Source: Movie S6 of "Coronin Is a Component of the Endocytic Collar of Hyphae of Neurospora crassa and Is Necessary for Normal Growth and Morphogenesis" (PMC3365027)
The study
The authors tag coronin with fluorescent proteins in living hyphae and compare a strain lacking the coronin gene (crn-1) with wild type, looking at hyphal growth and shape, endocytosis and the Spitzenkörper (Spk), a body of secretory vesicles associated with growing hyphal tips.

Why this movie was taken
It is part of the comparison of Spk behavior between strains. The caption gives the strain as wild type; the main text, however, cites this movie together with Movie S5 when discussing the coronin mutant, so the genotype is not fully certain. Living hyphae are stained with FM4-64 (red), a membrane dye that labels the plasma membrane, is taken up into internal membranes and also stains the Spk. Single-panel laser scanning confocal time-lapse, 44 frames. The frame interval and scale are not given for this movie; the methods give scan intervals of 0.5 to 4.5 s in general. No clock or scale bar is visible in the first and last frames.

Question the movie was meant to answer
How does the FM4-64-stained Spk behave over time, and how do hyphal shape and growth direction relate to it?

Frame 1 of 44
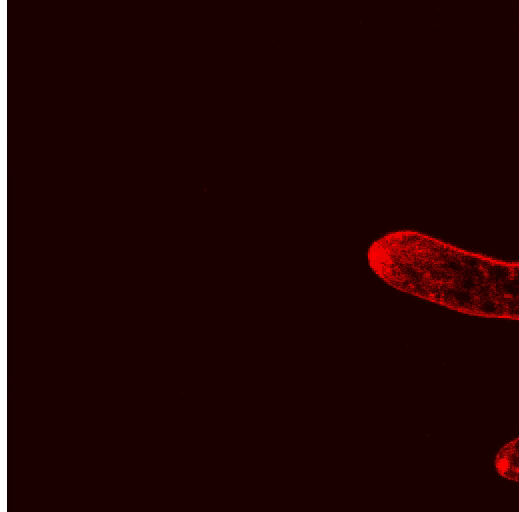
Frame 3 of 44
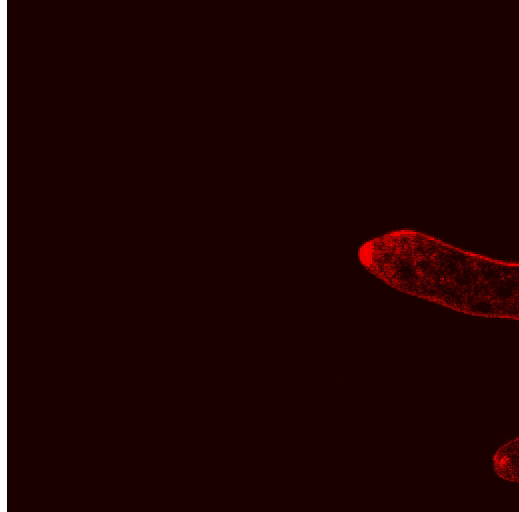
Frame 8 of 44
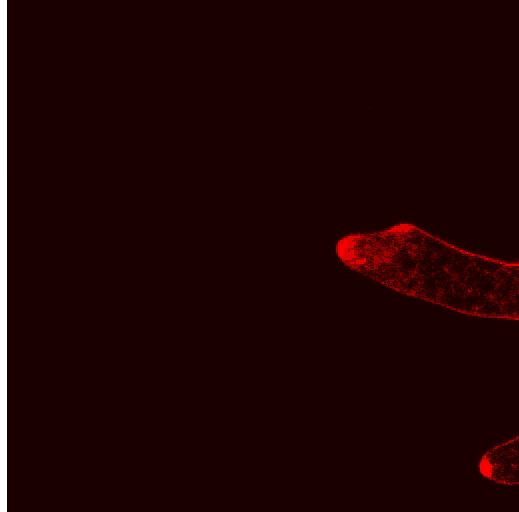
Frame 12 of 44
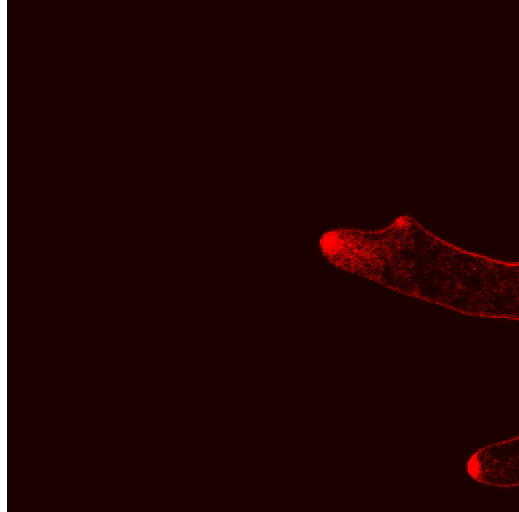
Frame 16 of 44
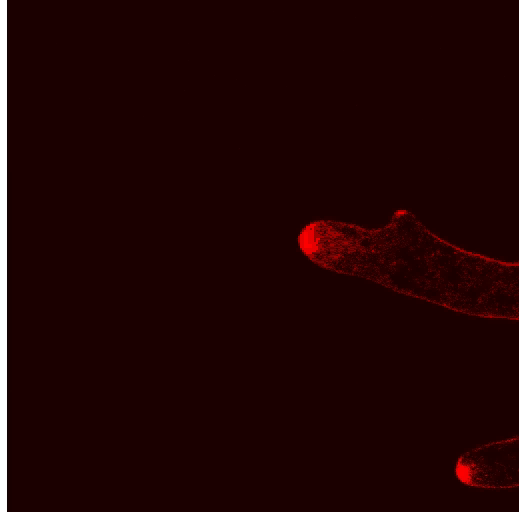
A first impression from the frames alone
The Spitzenkörper may be lost twice by the same sequence: detach as an intact body, scatter, then rebuild at the membrane. Seen: in frame 1 the FM4-64 body sits slightly behind the apical membrane. It is grainy or nearly gone in frames 2-4, and a cap appears against the membrane at frame 5. In frames 30-31 a still-compact body is again set back from the membrane. It breaks into grains by 32-35, and stain regathers at the front from about 36-37. The tip barely advances during both losses. Inference: if a supply simply ran out, the body should fade in place. A body that first moves back intact suggests failure of its link to the apex (actin, polarisome or exocyst), with dispersal following. Forward extension had already stopped by about the frame of withdrawal, so detachment and arrest are nearly simultaneous. The first sequence was already under way when the movie began, so its start was missed. The first recovery is abrupt and the second slow, after flank swelling, so how much of the old structure survives may differ.

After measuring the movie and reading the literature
Hyphal tip's vesicle body slips back, then scatters
In one of two losses seen in one fungal tip, the bright body of vesicles that drives growth moved back from the front membrane while part of it was still compact, scattered within about two frames and reformed unsteadily, a retract-and-vanish behaviour already described in the same paper and in later work.

What this movie cannot test comes first: it has one membrane dye, one plane and one hypha that loses its Spitzenkörper (Spk), so the proposed cause, failure of an apical anchor, is untested.

Of the two losses in the smaller hypha, one supports withdrawal before dispersal. At frame 29 the body lies against the membrane. Its peak then sits 11, 14 and 22 px from the outline at frames 30, 31 and 32, against 8 at frame 29, while the rim in front darkens and apical excess falls 15.6, 13.8, 9.1, 1.3. The leading edge stays still over frames 29-32 after averaging nearly 3 px per frame, while the outline swells slowly. Constant width argues against a focus change.

Several measurements cut against the stronger claim. Attached bodies reach 10 px, so frame 30 is only just outside their range; when the shift is clear, at 31, about 40% of the excess is gone, and no separate membrane peak is resolved until 32. Stain had spread along the lower flank at frames 25-29, and excess had fallen from 25.5 at frame 23 to 12-16 while the body was still at the membrane, though the larger hypha dimmed too. In the first loss, frames 1-2 show no gap; one appears at 3-4, when most signal has gone and after the whole image dimmed. Recovery is also earlier and less steady than stated: a patch at the membrane at 33, fading, a crescent at 37, a body at 40-44.

Other movies are mixed: S3 shows a slightly set-back body before one loss, whereas S4 and S5 losses mainly fade near the membrane. These were judged by eye. Withdrawal is therefore one way of losing the Spk, not a rule.

The behaviour is already in print. The source paper writes that in the mutant the Spk 'retracted into the subapical region and disappeared', and PMC6613077 summarises retraction then disappearance in Neurospora apical branching. What remains is a detail: Fig. 7f-g, labelled wild type, appears by eye to be a mirrored crop of the larger hypha. If so, the neighbour that lost its Spk belongs to the wild-type field and was left out of the figure. The paper itself mentions occasional loss in normal hyphae, so this is a small qualification from one hypha.

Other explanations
These overlap, so they do not sum to 100%.
1. General collapse of the apical actin array, Spk core included, with withdrawal as a by-product. For: Lifeact and fimbrin movies and text, in the mutant. Against: nothing here; untested in this hypha. About 50%.
2. A failed shift or split toward the lower flank destabilised the Spk. For: spread and second patch at 25-29, and the hypha bulges that way. Against: the withdrawal is inward. About 25% as trigger.
3. Cytoplasmic contraction, as described before apical branching. Against: no rearward jerk noticed by eye; cytoplasmic flow was not tracked. About 10%.
4. Body leaving the focal plane. For: a single plane, and the main hypha's body dims at 27-30. Against: constant width, sharp outline, 14-px in-plane shift, growth arrest. About 10%; not excluded without z-stacks.
5. Supply running out, fading in place. For: fading in frames 24-29, the first loss, and S4 and S5. Against: inward shift at 30-31. Not excluded for the first loss; about 15% for the second.

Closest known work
Nearest: PMC3365027 (source, opened): the same retract-then-disappear sequence with slowed growth, in delta crn-1. Left as new: only that one loss in a hypha that is probably WT is resolved frame by frame.
PMC6613077 (opened by passages): for N. crassa apical branching on agar the Spk retracts about 12 s after a cytoplasmic contraction and disappears about 47 s later; after obstacle hits it shrinks without retracting. Same order; differs because no obstacle or twin branch is seen here, and contraction was not noticed.
PMC3265482 (opened by passages): polarisome dispersal in fusion and wounding; no Spk detachment in the passages returned.
PMC7275032 and PMC12387980: abstracts only; leads, not tests. The original apical-branching papers were not opened.

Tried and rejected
'Same sequence twice': not sustained (1 of 2). 'Intact' withdrawal: narrowed to partly compact, since 40% of excess is gone when the shift is unambiguous. Focus drift as full explanation: disfavoured by constant widths. Repeated frames: none. Peak depth after frame 32 follows membrane patches and was not used as a body track; areas at 43-44 are unreliable because the hypha reaches the lower edge. Not run: cytoplasmic flow tracking, quantified losses in S1-S5.

